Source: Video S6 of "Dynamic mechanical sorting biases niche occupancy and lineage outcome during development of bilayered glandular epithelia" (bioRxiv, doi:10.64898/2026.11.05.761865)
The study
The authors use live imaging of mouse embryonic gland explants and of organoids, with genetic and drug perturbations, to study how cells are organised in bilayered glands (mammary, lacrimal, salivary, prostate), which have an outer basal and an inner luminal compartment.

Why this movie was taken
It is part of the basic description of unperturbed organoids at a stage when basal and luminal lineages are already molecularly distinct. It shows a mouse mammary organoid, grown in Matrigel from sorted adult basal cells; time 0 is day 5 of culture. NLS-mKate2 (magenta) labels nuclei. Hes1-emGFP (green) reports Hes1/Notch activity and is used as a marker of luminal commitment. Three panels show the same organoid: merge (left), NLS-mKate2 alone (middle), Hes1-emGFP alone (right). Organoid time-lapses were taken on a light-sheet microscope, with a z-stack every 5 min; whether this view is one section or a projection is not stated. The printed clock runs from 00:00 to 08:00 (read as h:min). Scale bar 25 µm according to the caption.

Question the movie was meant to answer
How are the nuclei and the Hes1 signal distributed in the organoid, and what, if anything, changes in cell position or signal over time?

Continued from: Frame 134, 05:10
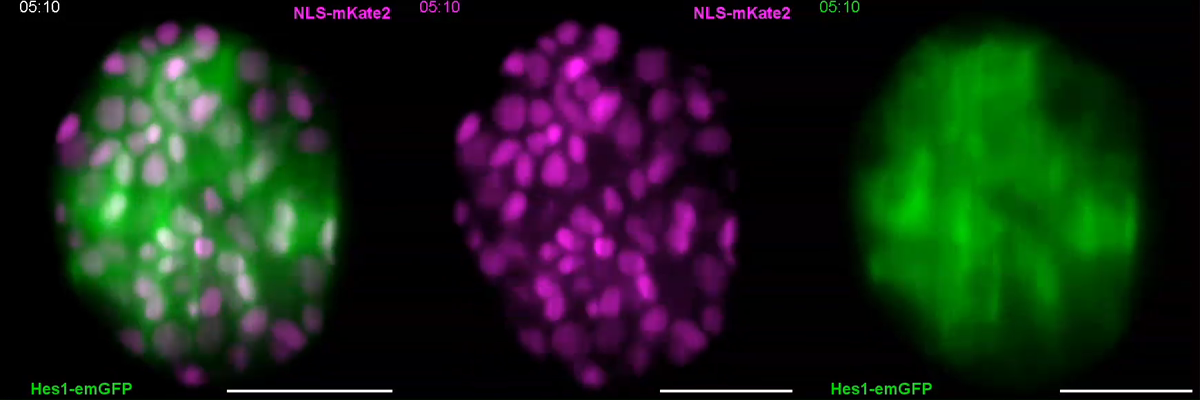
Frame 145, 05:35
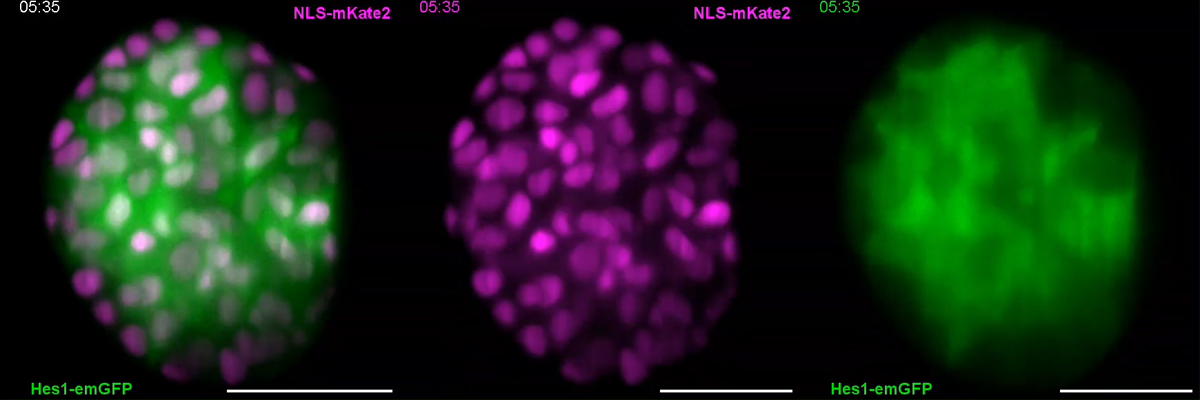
Hes1-low cells take places along the margin on two sides while the inner cells keep repacking. On the far side, a Hes1-low nucleus appears at the edge at 05:20 and is large and round by 05:25 to 05:35, outside the Hes1-high cell that had been exposed there. The marginal Hes1-emGFP rim is gone, so the usual basal-outside order returns, mainly because a Hes1-low cell covers the gap rather than because the Hes1-high cell moves far.

At the pole opposite the shoulder, a narrow nucleus pointing outward appears at 05:20 and is shorter and at the margin by 05:30 to 05:35. Its cell may be inserting between basal-like neighbours, but its origin is unseen and depth change could contribute.

Centrally, the Hes1-weak slit largely closes by 05:35, and nuclei regroup across it, again arguing against a stable lumen. The bright nucleus that might have been compacting fades by 05:30 without visible fragments, so death is less likely. Between the shoulder and flank, a Hes1-low area becomes clearer, and a slender Hes1-high strip beside an oblique nucleus points outward there, probably a cell extending or squeezing through. The Hes1-high flank persists, with a nucleus brightening at its margin.

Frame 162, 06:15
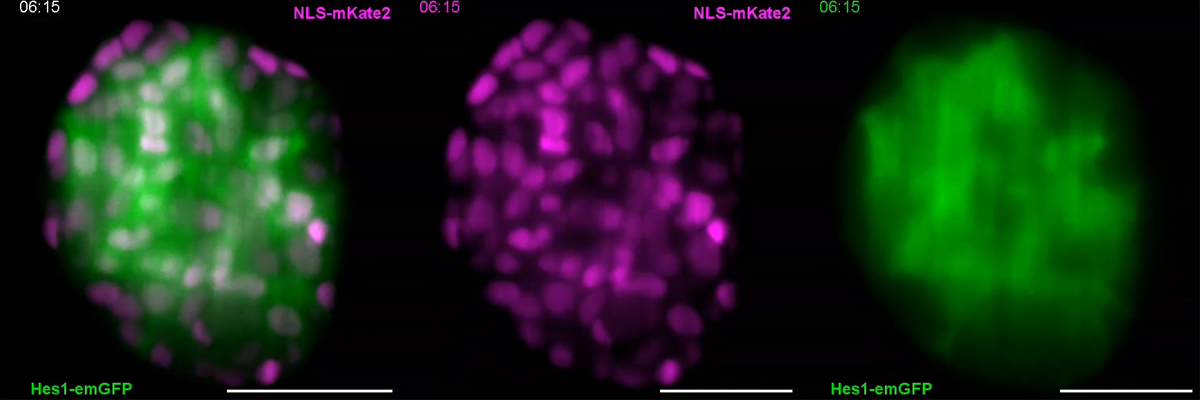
Two cells between the outer row and the centre probably enter mitosis, adding to the evidence that growth is not confined to the basal-like layer. An oval nucleus just inside the outer row at 05:40 becomes a broad, faint NLS-mKate2 patch by 05:45, at about half its former signal, as expected after envelope breakdown. The patch lasts about 15 minutes, and by 06:10 two small, faint nuclei lie in its place, probably daughters. A deeper patch is faint from 05:40 and clears by 05:55 to 06:00 beside rounded nuclei, but neighbours were already there.

At the pole opposite the shoulder, the Hes1-low nucleus that had reached the margin narrows at 05:45 and moves inward by about one nuclear diameter by 06:15. Its place at the edge was therefore temporary.

A compact, bright inner nucleus keeps its form to 05:50, becomes a small bright body cupped by a crescent at 06:00, then a dimmer, two-lobed nucleus by 06:15. A neighbour may be wrapping around or engulfing it, or it may be fragmenting or squeezed. Another bright nucleus becomes two stacked blocks at 06:15, but streaking makes division unsafe to infer. The same streaking prevents me from reading the apparent Hes1 changes on the flank and opposite edge as Notch switching.

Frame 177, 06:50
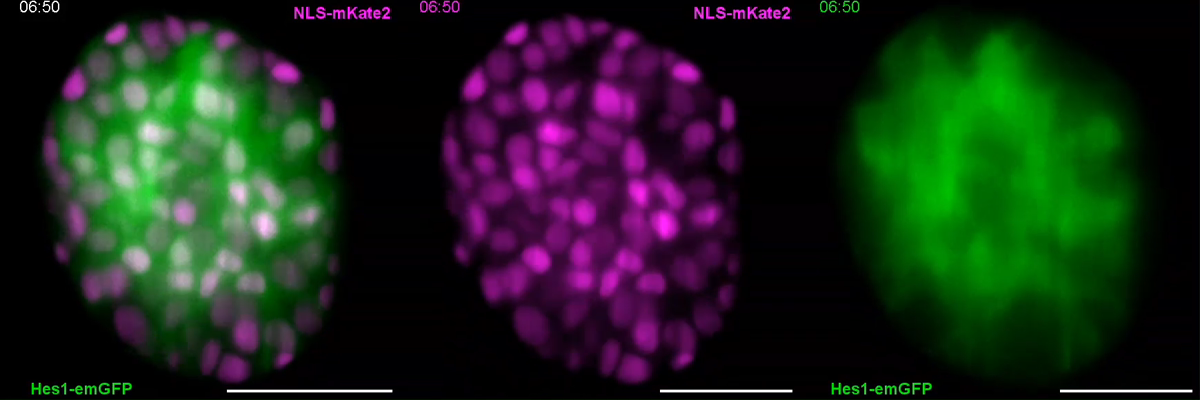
A Hes1-low cell continues inward from the outer row while the two-compartment pattern persists. At the pole opposite the shoulder, the nucleus that left the margin moves deeper and brightens from 06:25, and by 06:40 it lies about two nuclear diameters from the edge, at the border of the Hes1-high core. Reporter around it is higher than at the edge but still low, so its position has changed without evidence of luminal commitment; neighbours' light could explain the rise. Such cells help explain why this pole is again Hes1-low and holds nuclei more than one row deep.

The Hes1 rise near the opposite edge does not hold once the streaking clears, so it was probably optical. The two stacked bright nuclei merge in outline by 06:35, and one broad nucleus remains by 06:45; this fits overlapping neighbours better than separating daughters. Near the flank, three bright nuclei cluster from 06:25 to 06:35, then loosen.

Centrally, a Hes1-weak zone is again bordered by Hes1-high cells, but dim nuclei fill it by 06:50, favouring Hes1-low cells over a lumen. Elongated nuclei with little Hes1 become clearer along part of the flank's margin from 06:25, so basal-like cells probably cover at least part of it.

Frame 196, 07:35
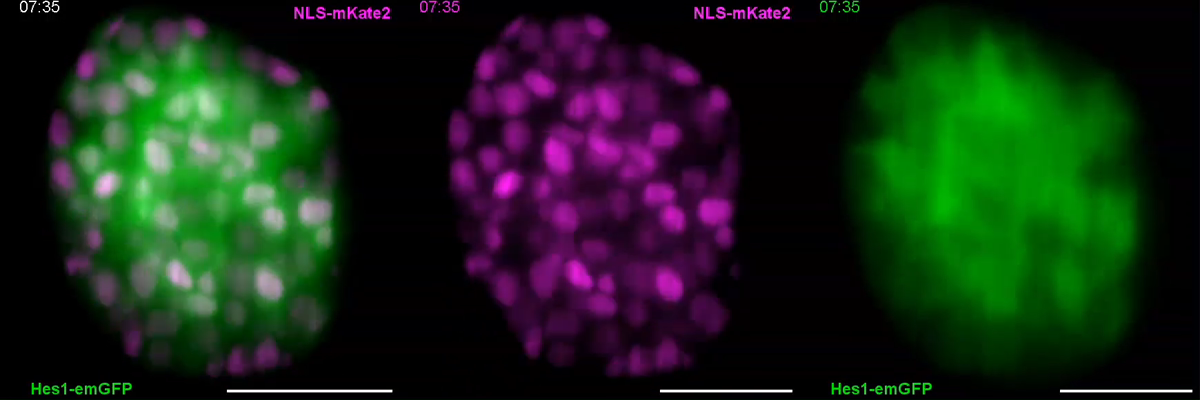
The inner cells refill the central Hes1-weak zone: it becomes indistinct after about 07:10, and by 07:35 Hes1-emGFP is more even across the centre, with nuclei still inside. Hes1-high cells probably moved in or over it; a depth change could contribute, but a stable lumen is again unlikely.

The outer row also reorganises. On the lower far side, a broad nuclear shape at 06:50 resolves into two bright, parallel, Hes1-low nuclei by 07:00, one at the margin and one just inside. By 07:25 three smaller nuclei are spread there instead. Division is possible, but I see no phase of dispersed NLS-mKate2, so cells sliding through the view are equally likely.

Inside, two touching nuclei at 07:10 are separate by 07:20, the outer one very bright. They look like neighbours parting, since no mitotic stage is seen. Another bright nucleus stays in place but stretches by 07:20, probably as its cell is squeezed. Inward of the lower flank, a patch low in both signals opens around 07:10 to 07:20, then breaks up by 07:35, so any cavity there was transient.

On the flank, a bright nucleus within Hes1-emGFP again reaches the edge by 07:35, so basal-like cover there is incomplete or varies with depth. Most other outer cells remain Hes1-low.

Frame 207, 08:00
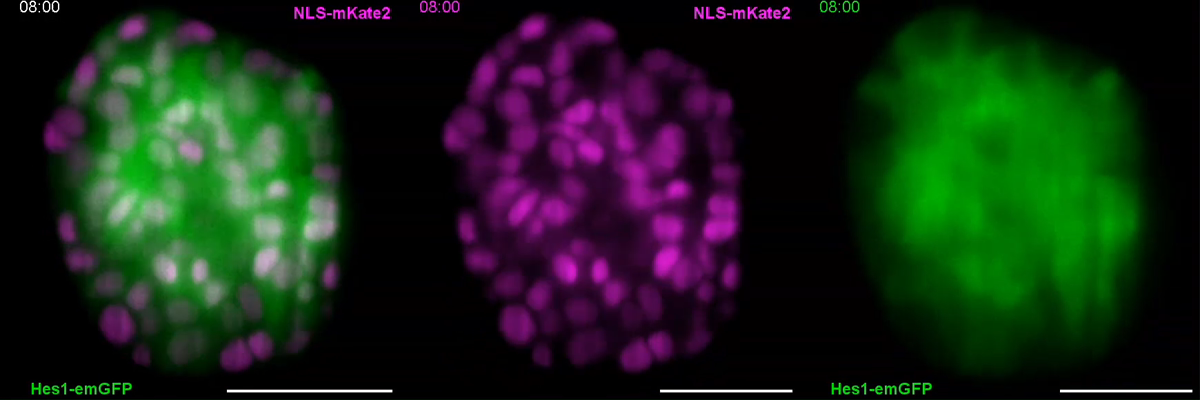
The inner cells reopen the centre within 25 minutes, and their nuclei now look more ordered around it. The central nuclei fade or shift from 07:45, and by 08:00 a nucleus-poor space is ringed by nuclei, several of them elongated and pointing toward it on one side. Hes1-emGFP still fills much of this space, so it is more likely to be luminal cell bodies converging, perhaps a rosette preceding a lumen, than an open cavity. Depth change could contribute.

Beside this space, nuclei regroup around a small Hes1-weak spot from 07:50. One nucleus there has little reporter around it, probably marking a Hes1-low cell among Hes1-high neighbours.

In the outer row, a Hes1-low nucleus on the far side becomes large and round by 07:50, and a brighter one separates at its outer edge by 08:00. Two cells sliding past each other fits best, since no dispersed NLS-mKate2 phase is seen. Hes1-high nuclei remain stacked on the flank. After eight hours, the Hes1-high core and mostly Hes1-low edge persist although individual cells have moved toward and away from the margin. The pattern is therefore probably maintained by cells repeatedly re-sorting, rather than by a barrier they never cross.

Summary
By day 5, cells descended from sorted adult basal cells have rebuilt a two-compartment epithelium: mostly Hes1-low cells line the Matrigel side and enclose a Hes1-high, luminal-committed core. From other work, dissociated adult basal cells regain multipotency and Notch1 activation switches them to luminal fate [PMC12084385]. The pattern is present at 00:00 and still recognisable at 08:00, yet individual cells move within minutes, and some move across the boundary zone. Opposite the flank, two Hes1-high cells approach the edge in turn (01:20 to 02:40; 03:05 to 05:10), with reporter reaching the margin beside them, and are later covered by Hes1-low cells (about 04:15; 05:20 to 05:35). On the flank, a Hes1-low cell moves inward from 01:05 to 01:40 and may return by 02:10. At one pole, another leaves the margin and lies about two nuclear diameters inside by 06:40. A central Hes1-weak zone sharpens by 03:50, largely closes by 05:35, reappears by 06:50 and fades by 07:35, so a stable lumen is unlikely. Divisions are probable in the outer row (00:25 to 01:15) and inside it (03:55 to 04:45, 05:45 to 06:10). The organoid's outline in view grows by about a fifth.

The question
The movie shows nuclei throughout the organoid, with a mostly Hes1-low outer row and Hes1-emGFP concentrated inside; 00:00, 03:50, 05:35 and 08:00 show this best. It also shows that positions change quickly in both directions while the overall pattern lasts. The authors' close-up of this same organoid (Supplementary Video 8) marks such excursions as In-Out-In and Out-In-Out, which supports reading them as movements of single cells rather than of different cells entering view. Some links, such as the flank cell at 01:50 to 01:55, remain inferred. Hes1 level changes less clearly than position: the outward-moving cells keep reporter near the edge, and the inward-moving pole cell stays low. Average reporter near the edge rises until about 04:00 and then falls, while the core declines slightly, but blur, streaks and depth could cause this, so Notch switching is not shown. No basal marker or matrix label confirms outer identity or contact, and the flat flank remains uncertain as a basal margin.

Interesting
First, Hes1-high cells can sit at or near the margin for half an hour, then lie behind a Hes1-low cell again. Restoration came mainly from a Hes1-low cell covering the gap, so basal-like cells may compete better for the matrix rather than luminal cells being expelled. I am moderately confident of the positions, less of the mechanism. Tracking in three dimensions with membrane, keratin-14 and laminin markers, and blocking integrins, would test this.

Second, the central Hes1-weak zone opens and closes within tens of minutes. It could be motile Hes1-low cells or a small unstable cavity; three nuclei shrinking or fading there between 03:20 and 03:50 also leave room for cell death. I favour cells, with moderate confidence. A membrane label plus ZO-1 or podocalyxin, and a caspase reporter, would distinguish these and show whether the ring at 08:00 is a rosette preceding a lumen.

Third, divisions occur in both compartments. The outer daughters stayed in Hes1-low territory and the inner pair near the flank in Hes1-high territory while followed, so these divisions did not obviously move cells between compartments. Confidence is moderate because chromosomes are not resolved. H2B imaging with lineage tracking would test it; blocking mitosis acutely would show whether mixing needs division, and blocking myosin whether it needs contractility.

